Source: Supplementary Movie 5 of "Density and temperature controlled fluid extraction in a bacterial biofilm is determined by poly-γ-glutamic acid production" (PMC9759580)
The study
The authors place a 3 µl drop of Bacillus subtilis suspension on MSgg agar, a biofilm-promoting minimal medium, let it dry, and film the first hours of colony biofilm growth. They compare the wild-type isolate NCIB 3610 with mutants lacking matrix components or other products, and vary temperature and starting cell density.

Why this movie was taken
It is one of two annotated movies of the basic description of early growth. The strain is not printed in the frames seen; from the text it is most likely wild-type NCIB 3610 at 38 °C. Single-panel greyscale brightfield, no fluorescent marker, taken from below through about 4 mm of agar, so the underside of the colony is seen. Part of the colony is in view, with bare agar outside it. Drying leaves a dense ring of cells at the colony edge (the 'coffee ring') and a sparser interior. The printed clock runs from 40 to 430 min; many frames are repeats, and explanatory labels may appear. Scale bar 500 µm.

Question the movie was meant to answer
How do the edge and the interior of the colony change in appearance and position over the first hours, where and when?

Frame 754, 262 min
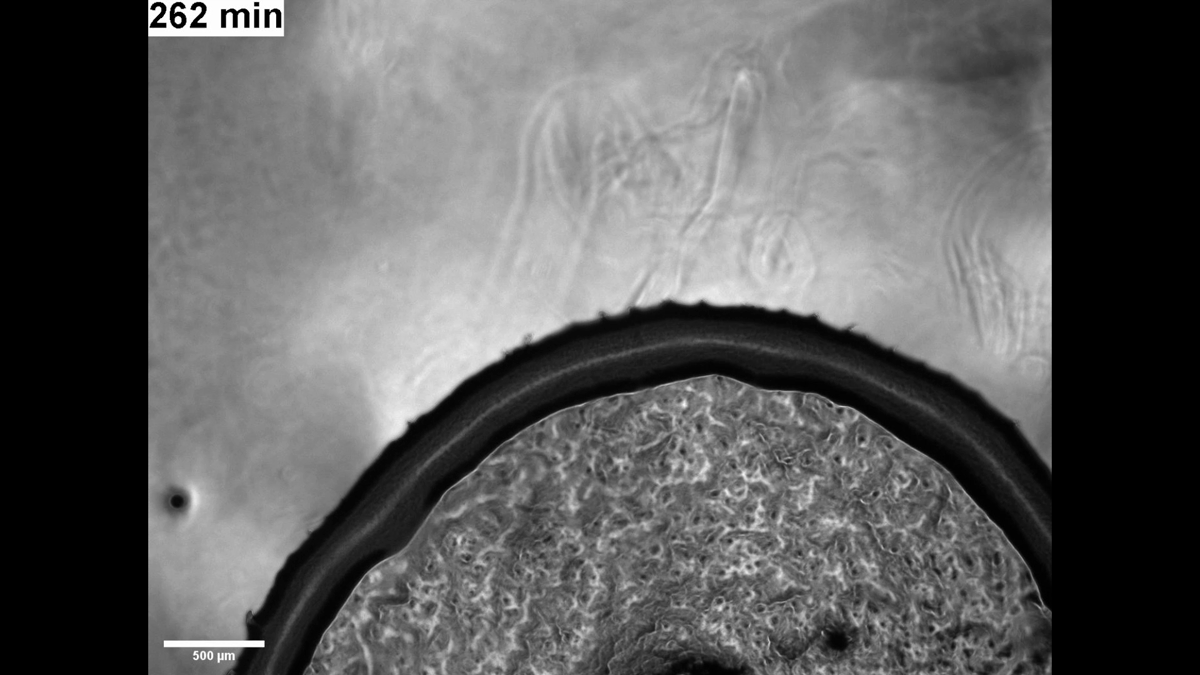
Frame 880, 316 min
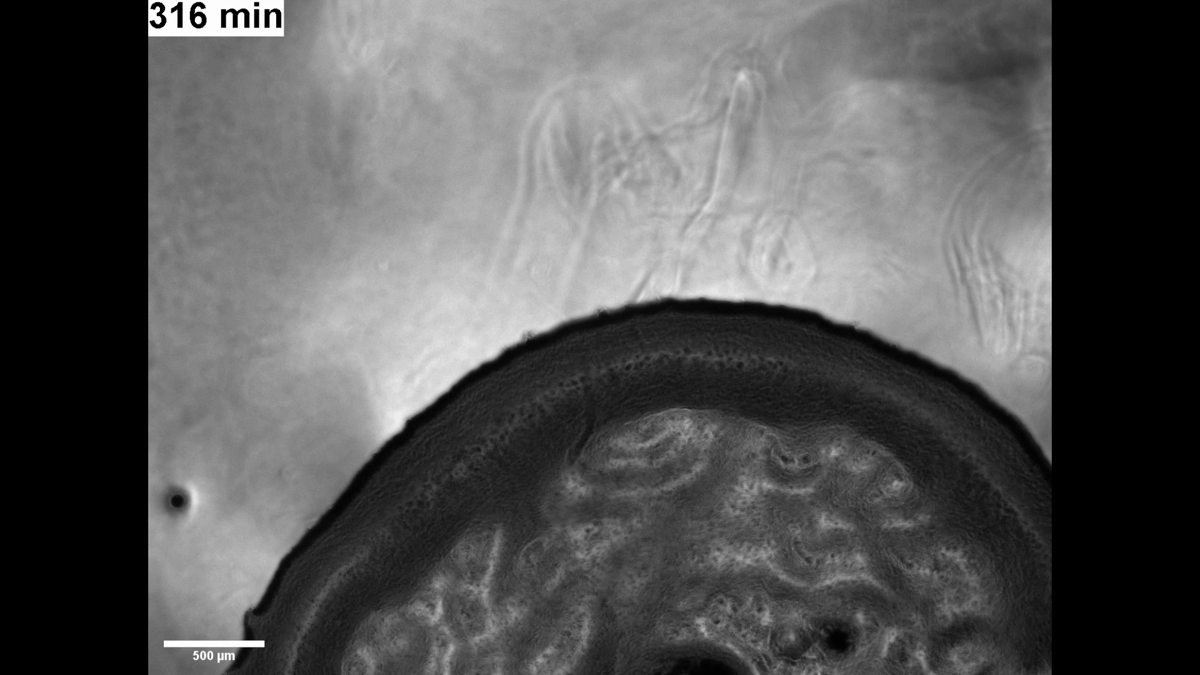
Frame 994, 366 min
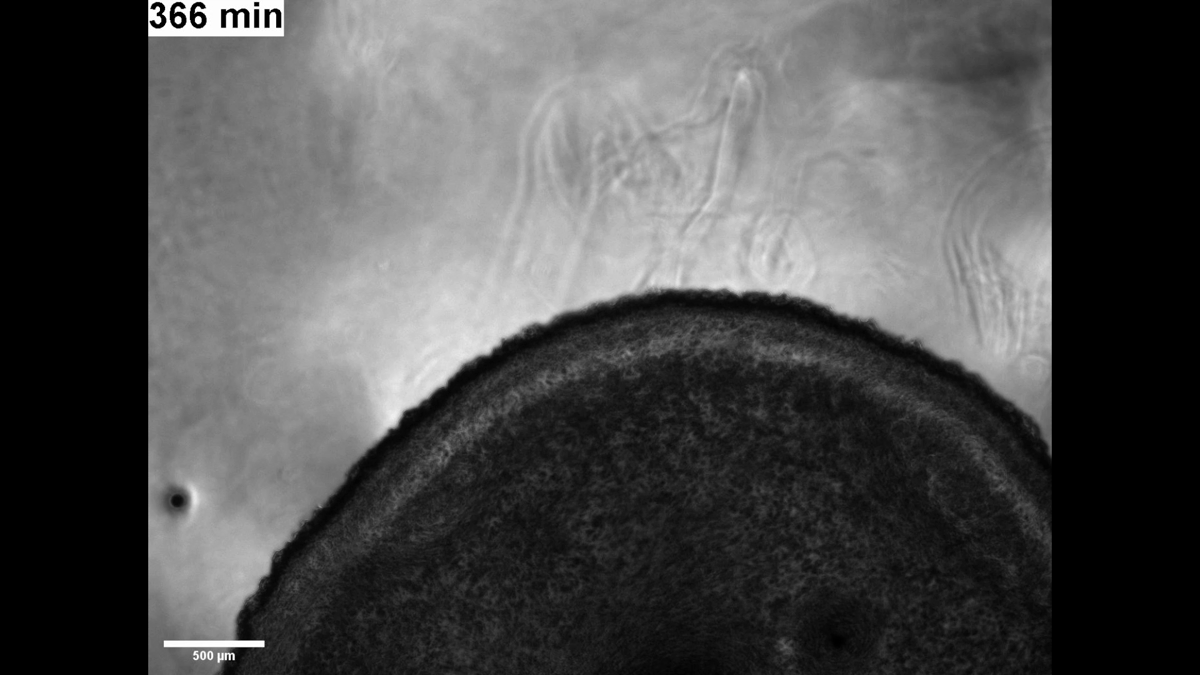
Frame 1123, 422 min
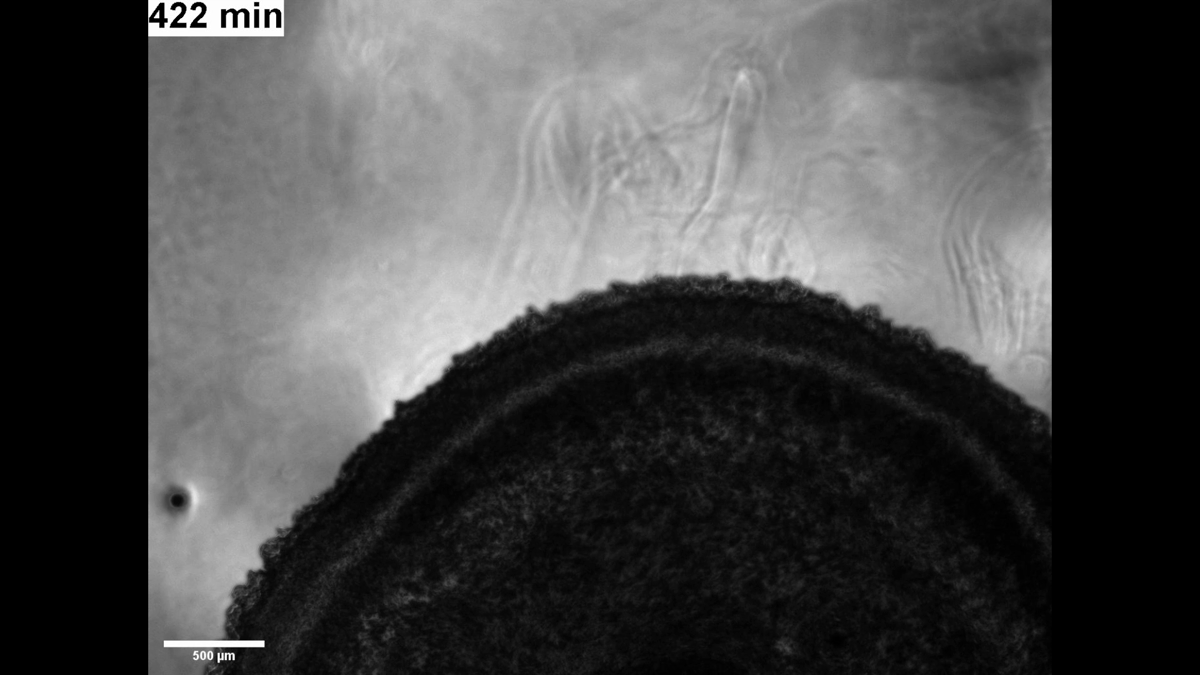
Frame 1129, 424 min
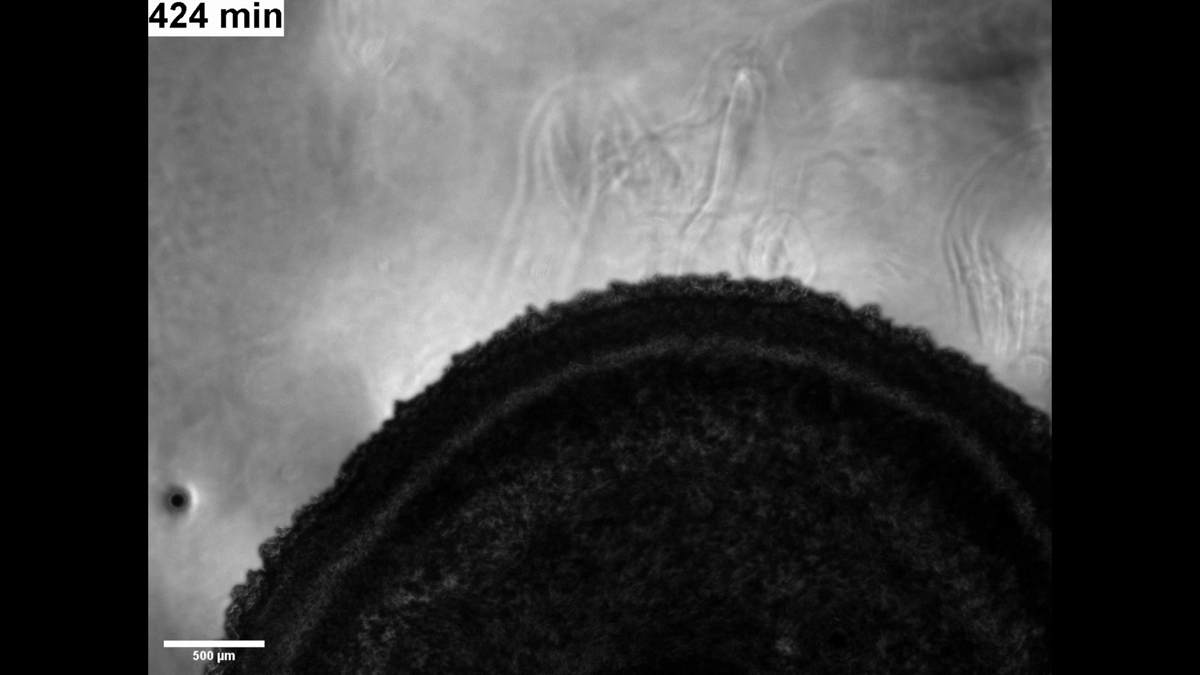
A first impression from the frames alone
A row of fairly regular dark spots appears on the ridge crest and widens into a mottle that becomes fixed. Seen: from about 288-302 min the smooth pale crest breaks into a single file of small dark spots, roughly 50 µm apart by eye. By 330-344 min the spots form a broad mottle extending inward. The row lies where the ridge should be deepest, while the notes find the surrounding texture still reshuffling between images. Near-regular spacing suggests an instability rather than random clumps. Candidates are aerotactic clusters or bioconvection plumes (established in deeper B. subtilis suspensions, but possibly hard to start in so thin a layer), matrix-bound aggregates gathering in the deepest fluid, or surface dimples. If the spots are plumes or clusters that later set, the early pattern could template the mature mottle. The mechanism is inference.

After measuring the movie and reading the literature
Lasting dark spots appear on the wet rim
In one Bacillus subtilis colony, about five hours after the drop was placed, small dark spots appeared along the crest of the wet rim, some staying in place for over half an hour, and more appeared further in, but their spacing was no more regular than chance.

What could not be tested comes first: there is no height map, no fluorescence, no video-rate film of this rim and no second wild-type time-lapse, and the row was seen in 1 of 4 colonies viewed. The cause is therefore inference.

When a drop of Bacillus subtilis dries on biofilm agar, its dense edge draws up water and becomes a wet, swimming rim. The first reader saw regularly spaced dark spots on the rim's crest at about 288-302 min, spreading into a mottle.

The spots are real. They show in this movie and in Movie 1, a clean copy of the same colony. Deep dark minima on the crest rise from 26 to 247 per mm2 between 262 and 320 min, most starting at about 285-300 min over two thirds of the arc. Each is about 17 µm wide with a pale halo.

The regularity is not real. Neighbours are about 50 µm apart on average, but randomly scattered spots run through the same detector give the same spacing.

Some spots last. Thirty-nine of 1174 crest tracks live at least 36 min, against 8 of 1401 further out and none after shuffling; most tracks are short. Long tracks do not drift relative to the crest. From 302 min the crest pattern still correlates 0.46 after 20 min, while just inside it is at the null level. Nothing before about 294 min matches it. Contrast is flat across the rim at 298 min, then peaks about 38 µm inside the crest at 318 min and 75 µm inside at 338 min.

I favour stationary clumps of cells or matrix, at slightly under even odds. Movie 2 shows clumps in a static rim beside moving cells, but that whole rim is static. The EPS-less colony had few such spots at 198-226 min, but it was at another stage, was processed differently and grows dark streaks. Surface lenses remain a serious rival: halos fit them, and at a shallow threshold dark and bright features are equally common. Brightness alone does not explain the inward spread, since the brighter outer band has less contrast.

The paper's text, Fig. 1, supplement stills and sampled movie labels do not mention the spots; Figs 2-6 were not opened as images. The nearest known result is clumping in swarms before biofilm formation. What may be new is only where, in what order and for how long spots appear in this colony.

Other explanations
(1) Dimples or lenses of the liquid surface: dark core with pale halo, dark/bright counts nearly equal; long life is possible for a setting skin. Not excluded. 0.3.
(2) Visibility: clumps everywhere, seen only on the bright crest. For: first spots sit on the bright line. Against: at 338 min the outer band is brighter (40-44 grey levels) than the inner (34-39) yet has less contrast (0.055-0.056 against 0.077-0.097). Could explain the early single file. 0.2 as main cause.
(3) Bioconvection plumes or aerotactic clusters: random spacing, no net drift and small size differ from published plumes, about 130 µm wide coarsening to about 500 µm spacing in 500 µm-deep chambers (PMC12806025). Thin layers untested. 0.03.
(4) Starting aggregates showing again: cross-correlation of the 312 min pattern with 40-278 min frames does not clearly exceed the shifted null; it is 0.33 against 0.21 at 294 min and 0.59 against 0.22 at 302 min. Aggregates carried more than about 75 µm by the flow would be missed. 0.02.
(5) Compression, dust, repeats: rejected; present in Movie 1 and start at a definite time.

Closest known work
Nearest opened: PMC7963483 (passages). Dense dark multilayer islands form in B. subtilis swarms by a process resembling motility-induced phase separation and precede biofilm. Same: local dark patches in a motile population before a biofilm. Differs: those islands change within 1 s, in a swarm monolayer under kanamycin or a barrier; here some spots last over half an hour in a fluid ridge. Left as new: only the place, the inward order and the long life of spots in one colony.
PMC9759580 (source, opened): same colony; spots not mentioned.
PMC12806025 (opened, passages): larger, ordering plumes in deep chambers; here small and random.
PMC5884953 (abstract opening only): vortex-moving aggregates of motile cells and EPS producers in floating biofilms; possible relative.
PMC3000366 (abstract opening only): EpsE clutch and EPS promote biofilm aggregates; the source argues EpsE is not needed for arrest.

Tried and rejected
Regular spacing: rejected with a detector-matched null. A cruder 5 px hard-core null had given spacing 1.4-3.6 SD wider than random, because it ignored the detector's own exclusion. Seeding by starting aggregates: no match. First detector discarded, dominated by the crest brightness gradient; replaced by along-crest flattening. An earlier draft said contrast peaked on the crest at 298 min; rechecking a check shows it was flat, and this is corrected. Movie 9 was opened hoping for bslA but matches the supplement's sinR stills.

